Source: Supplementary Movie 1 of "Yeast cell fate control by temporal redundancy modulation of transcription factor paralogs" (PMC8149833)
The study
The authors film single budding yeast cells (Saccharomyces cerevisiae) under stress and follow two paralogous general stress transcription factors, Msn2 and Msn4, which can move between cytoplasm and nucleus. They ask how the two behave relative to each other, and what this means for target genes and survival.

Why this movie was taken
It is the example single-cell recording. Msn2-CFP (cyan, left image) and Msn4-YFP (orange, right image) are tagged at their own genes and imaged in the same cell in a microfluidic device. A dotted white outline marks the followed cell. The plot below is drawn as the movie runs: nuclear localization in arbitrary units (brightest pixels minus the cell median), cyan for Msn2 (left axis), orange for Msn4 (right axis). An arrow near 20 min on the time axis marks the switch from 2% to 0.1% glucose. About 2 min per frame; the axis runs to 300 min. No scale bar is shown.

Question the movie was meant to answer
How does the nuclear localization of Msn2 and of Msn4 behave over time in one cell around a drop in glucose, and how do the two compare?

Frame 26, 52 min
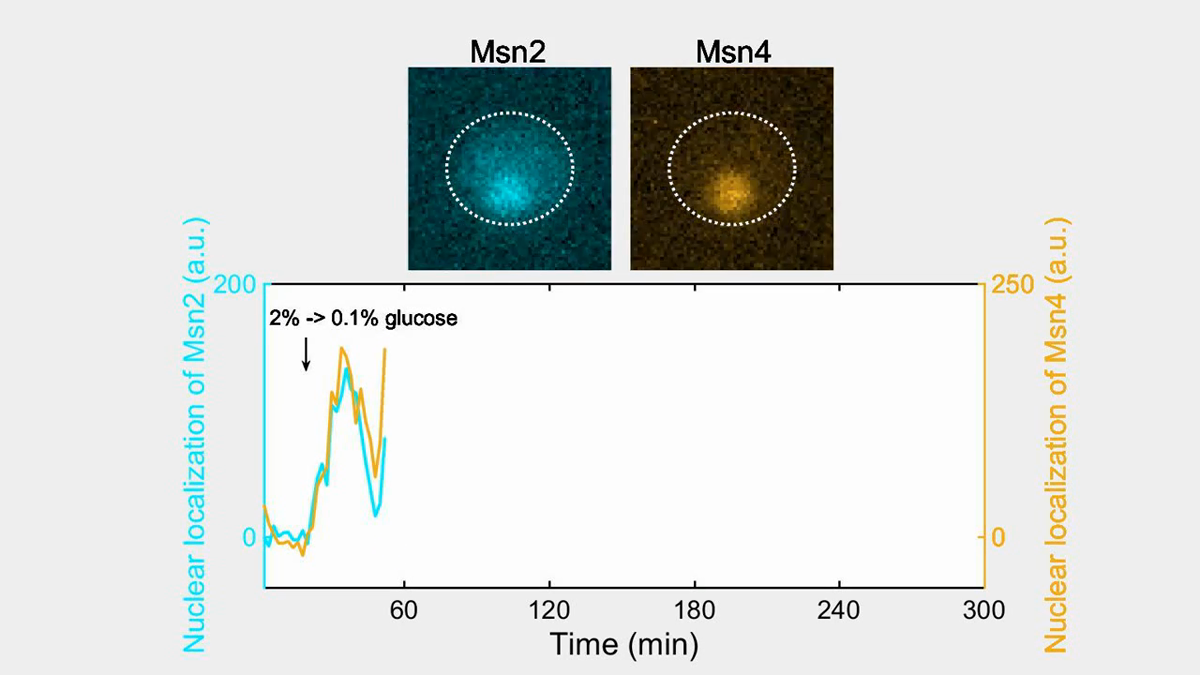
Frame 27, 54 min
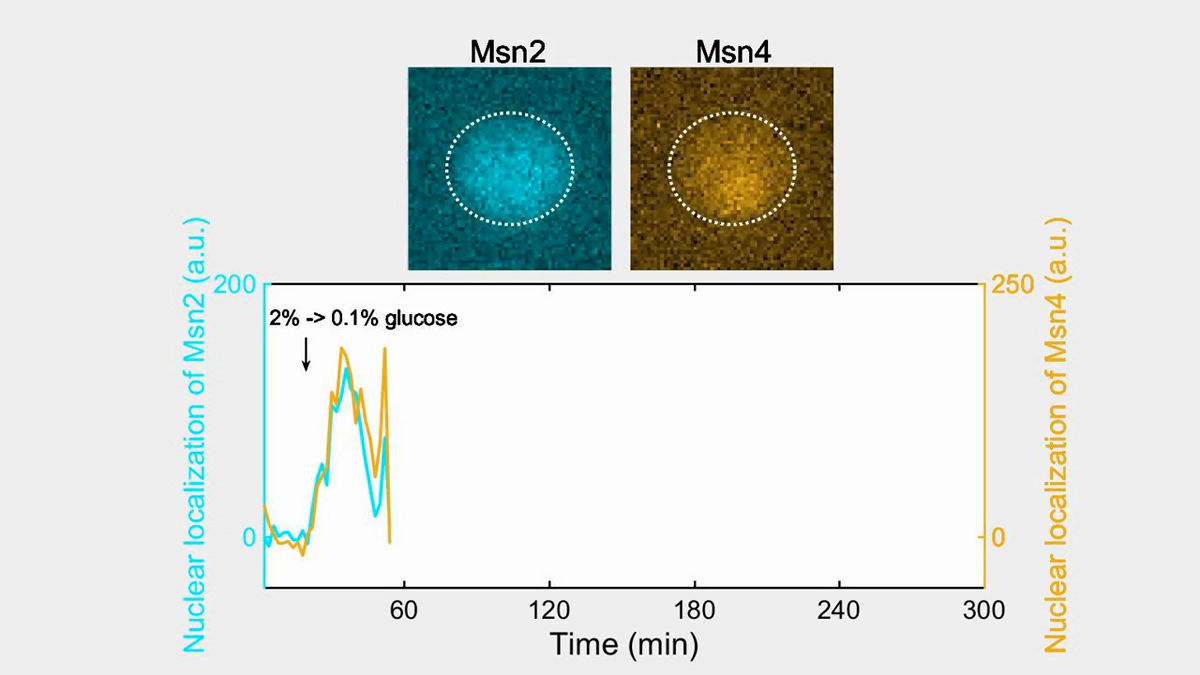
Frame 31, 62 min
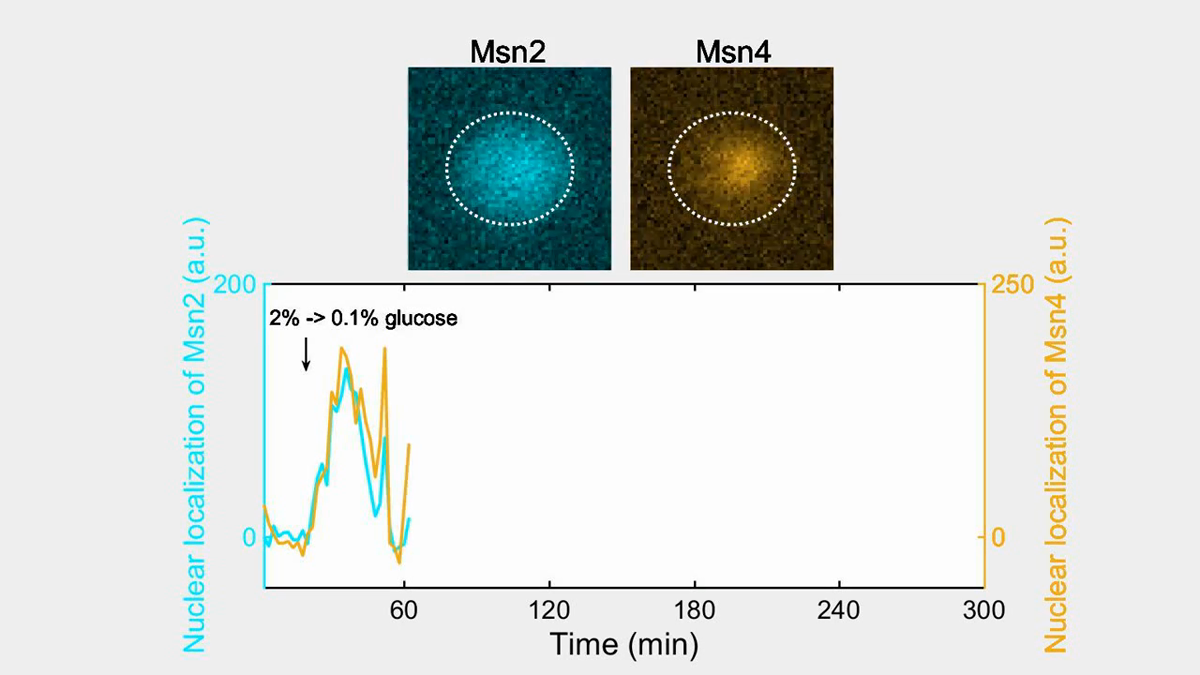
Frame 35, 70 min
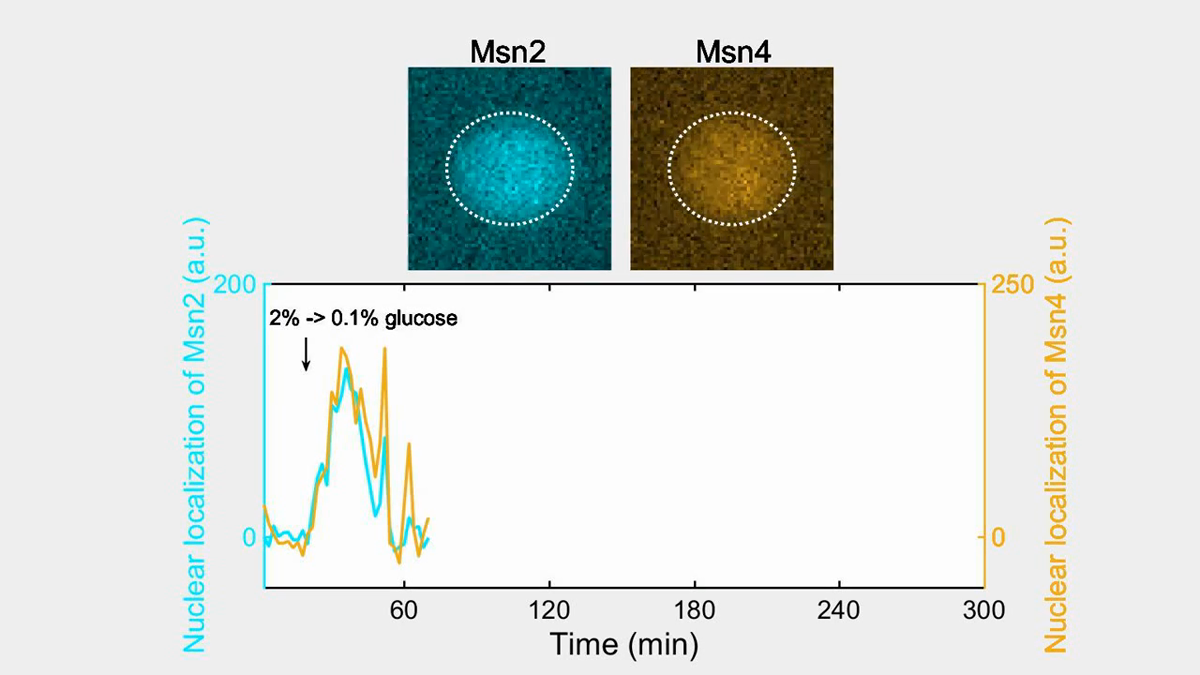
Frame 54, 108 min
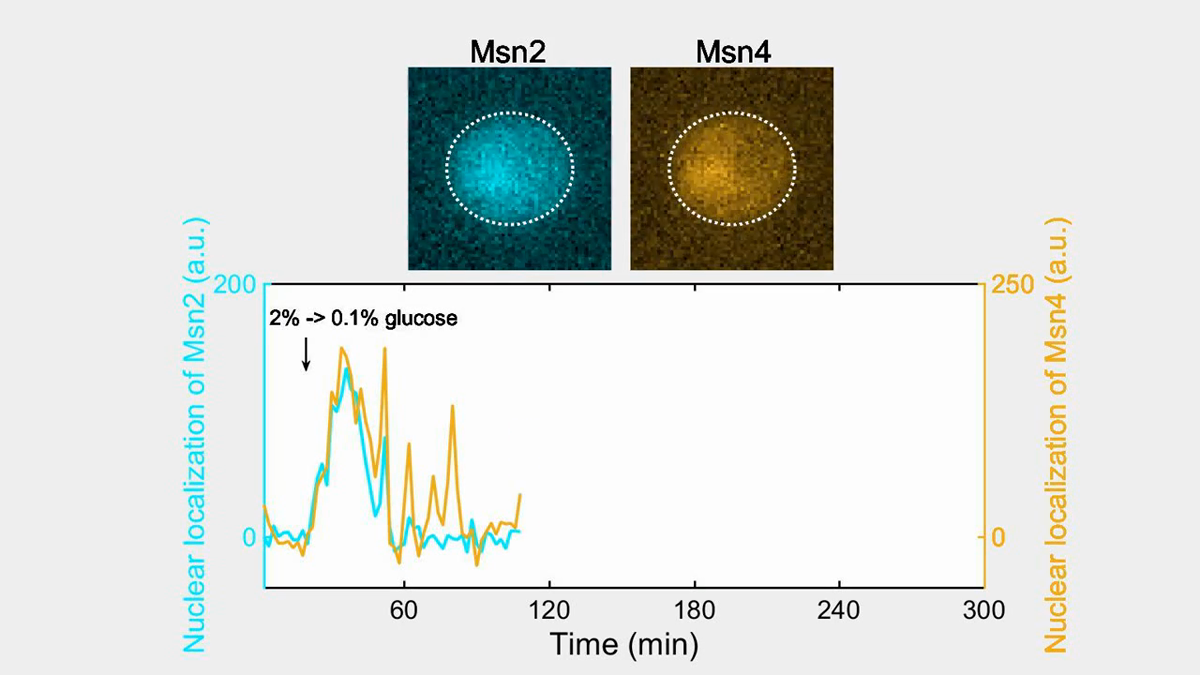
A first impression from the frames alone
Msn4 enters the nucleus repeatedly while Msn2, abundant in the same cell, stays cytoplasmic. Seen: Msn4 scores about 90, 60 and 130 at 62, 72 and 80 min. Msn2 shows at most a trace at 62 min and none above quiet frames at 72-80 min. Minutes earlier (22-52 min) and later (150-170 min) both enter together at similar Msn4 scores. Known: both factors are thought to read the same PKA-controlled import and export signals. Inference: the coupling between the paralogues is conditional. Neither a larger Msn4 pool nor slow Msn2 import explains the missing Msn2, and a pulse just as short at 170 min carried Msn2 well. Msn2 may be temporarily refractory after its first large burst, or Msn4 may have a private input.

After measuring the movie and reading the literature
Msn4 pulses into the nucleus mostly without Msn2
In one starved yeast cell the stress factor Msn4 entered the nucleus three times with its twin Msn2 weak or missing, most clearly once, and the source paper already marks that pulse, counts such events and proposes a mechanism.

What this movie cannot test comes first. There is no fluorophore swap, z-stack, nuclear marker or kinase perturbation, and only one cell. The cause is therefore inferred from the paper.

After the drop to 0.1% glucose, Msn4 enters the nucleus briefly at 62, 72 and 80 min. Plotted Msn2 is at baseline in two of the three pulses and a small trace in the first. A short pulse at 170 min with a similar Msn4 score carries Msn2 strongly (93 and 80).

I then asked whether the Msn2 image contains the Msn4 pulse shape. At 52, 160 and 170 min it does (slopes 0.32, 0.44, 0.60). At the three pulses it is 0.09-0.21. Against the 52 min reference, the shortfall is decisive only at 80 min (p below 0.001) and marginal at 62 and 72 min (p about 0.04; 0.07 for 72-74 pooled). A signal as weak as at 48 min (0.19) is not excluded at any pulse, and some Msn2 is detected in the pooled frames. At 110 min the plot and the pixels disagree: the score suggests Msn4 nearly alone, the image shows Msn2 with it. So "stays cytoplasmic" is too strong; "relatively depleted in the nucleus" is what is seen.

Movie 2, one cell at 0.05% glucose, has an Msn4-dominated cluster and later Msn2-dominated pulses on its plot, but the pixel test finds Msn2 in that cluster too (slope 0.21). This repeats unequal pulses, not exclusive ones.

The reader's inference that coupling is conditional is supported by the paper's population data: 148 Msn4-only, 227 Msn2-only and 262 coincident events at this glucose level. A separate Msn4 input is the authors' explanation, from Msn4 pulsing without PKA and from Yak1 titration. Differential PKA affinity alone would favour Msn2. A refractory Msn2 is weakly supported: the ratio does fall through the first burst, but Msn2 re-entered at 52 min, and coincidence at 0.05% glucose starts high and falls with time (Supp. Fig. 6d), the opposite of recovery. That curve is cumulative and from another condition, so it does not settle this cell.

The finding is in the source paper. Fig. 1b plots this trace and arrows the 80 min pulse. Earlier papers stressed synchrony under other stresses. Only the graded nature of the deficit is mine, and it makes the case more ordinary.

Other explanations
1. Temporary Msn2 refractoriness or adaptation after the first burst (about 10%). For: the slope falls within the burst (0.67 to 0.19), is low at 60-82 min and high at 110-116 min. Against: Msn2 re-entered at 52 min (score 79), right after the burst. In the paper's population data at 0.05% glucose coincidence starts highest (about 0.39) and falls over about 5 h (Supp. Fig. 6d), opposite to recovery from an early refractory period; but that curve is cumulative, at another glucose level, and excludes the transient. Not testable from one cell.
2. Weak CFP sensitivity hiding part of Msn2 (about 10% as a substantial contributor, most plausible at 62 and 72 min). For: a 0.19-strength signal is not excluded at any pulse, and Msn2 residue is detected. Against: 80 min excludes 0.32 (p below 0.001), and Msn2 is plain at equal Msn4 score at 170 min. A fluorophore swap is needed and cannot be run here.
3. Focus or z position (about 2%). Both channels show the same cell; no z-stack is given for these channels. Not excluded directly.
4. CFP and YFP exposed at slightly different moments (about 2%). The 78-82 min pulse spans three frames, which argues against it.
YFP bleed-through into CFP could explain the residual Msn2 signal but not missing Msn2. Untested.

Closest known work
PMC8149833 (source, opened): nearest. Same cell, same trace, same 80 min pulse arrowed, population counts and mechanism. Left as new: only that the Msn2 deficit is graded in the pixels.
PMC6874299 (opened, passages): Msn4-GFP and Msn2-mCherry in the same cells under salt, reported highly synchronised even in stochastic pulsing. Same paired measurement, opposite emphasis, different stress and fluorophores.
PMC5047750 (opened, passages): both factors in the same cells correlate in time under PKA inhibitor, KCl and ethanol, Msn4 level more variable. No Msn4-only pulses in the passages read.
PMC5974876 (opened, metadata only): oscillatory Msn2/Msn4 localization by title; content untested.
PMC5376668 (not opened, abstract): light drives Msn2 oscillations; not paralogue divergence.

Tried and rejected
First crop included the panel label; redone, but the outline was fitted only by its bounding box, so the mask is approximate (also in Movie 2). Spot-minus-ring and top-pixel scores read above zero in quiet frames and were replaced by spatial regression with a quiet-frame null and added-signal tests. The first added-signal test used only 0.40; the nearer references 0.32 and 0.19 weaken the result. The Movie 2 test first crashed, was repaired, and showed Msn2 present in the Msn4-dominated cluster; its reverse test also gave co-localisation (Msn4-on-Msn2 slope 1.28 at frames 114-118, against 1.64 early), so I dropped the claim that Movie 2 shows exclusive pulses. Tip digitisation failed where traces overlap. Literature searches for refractory behaviour and pulse timing found nothing closer.

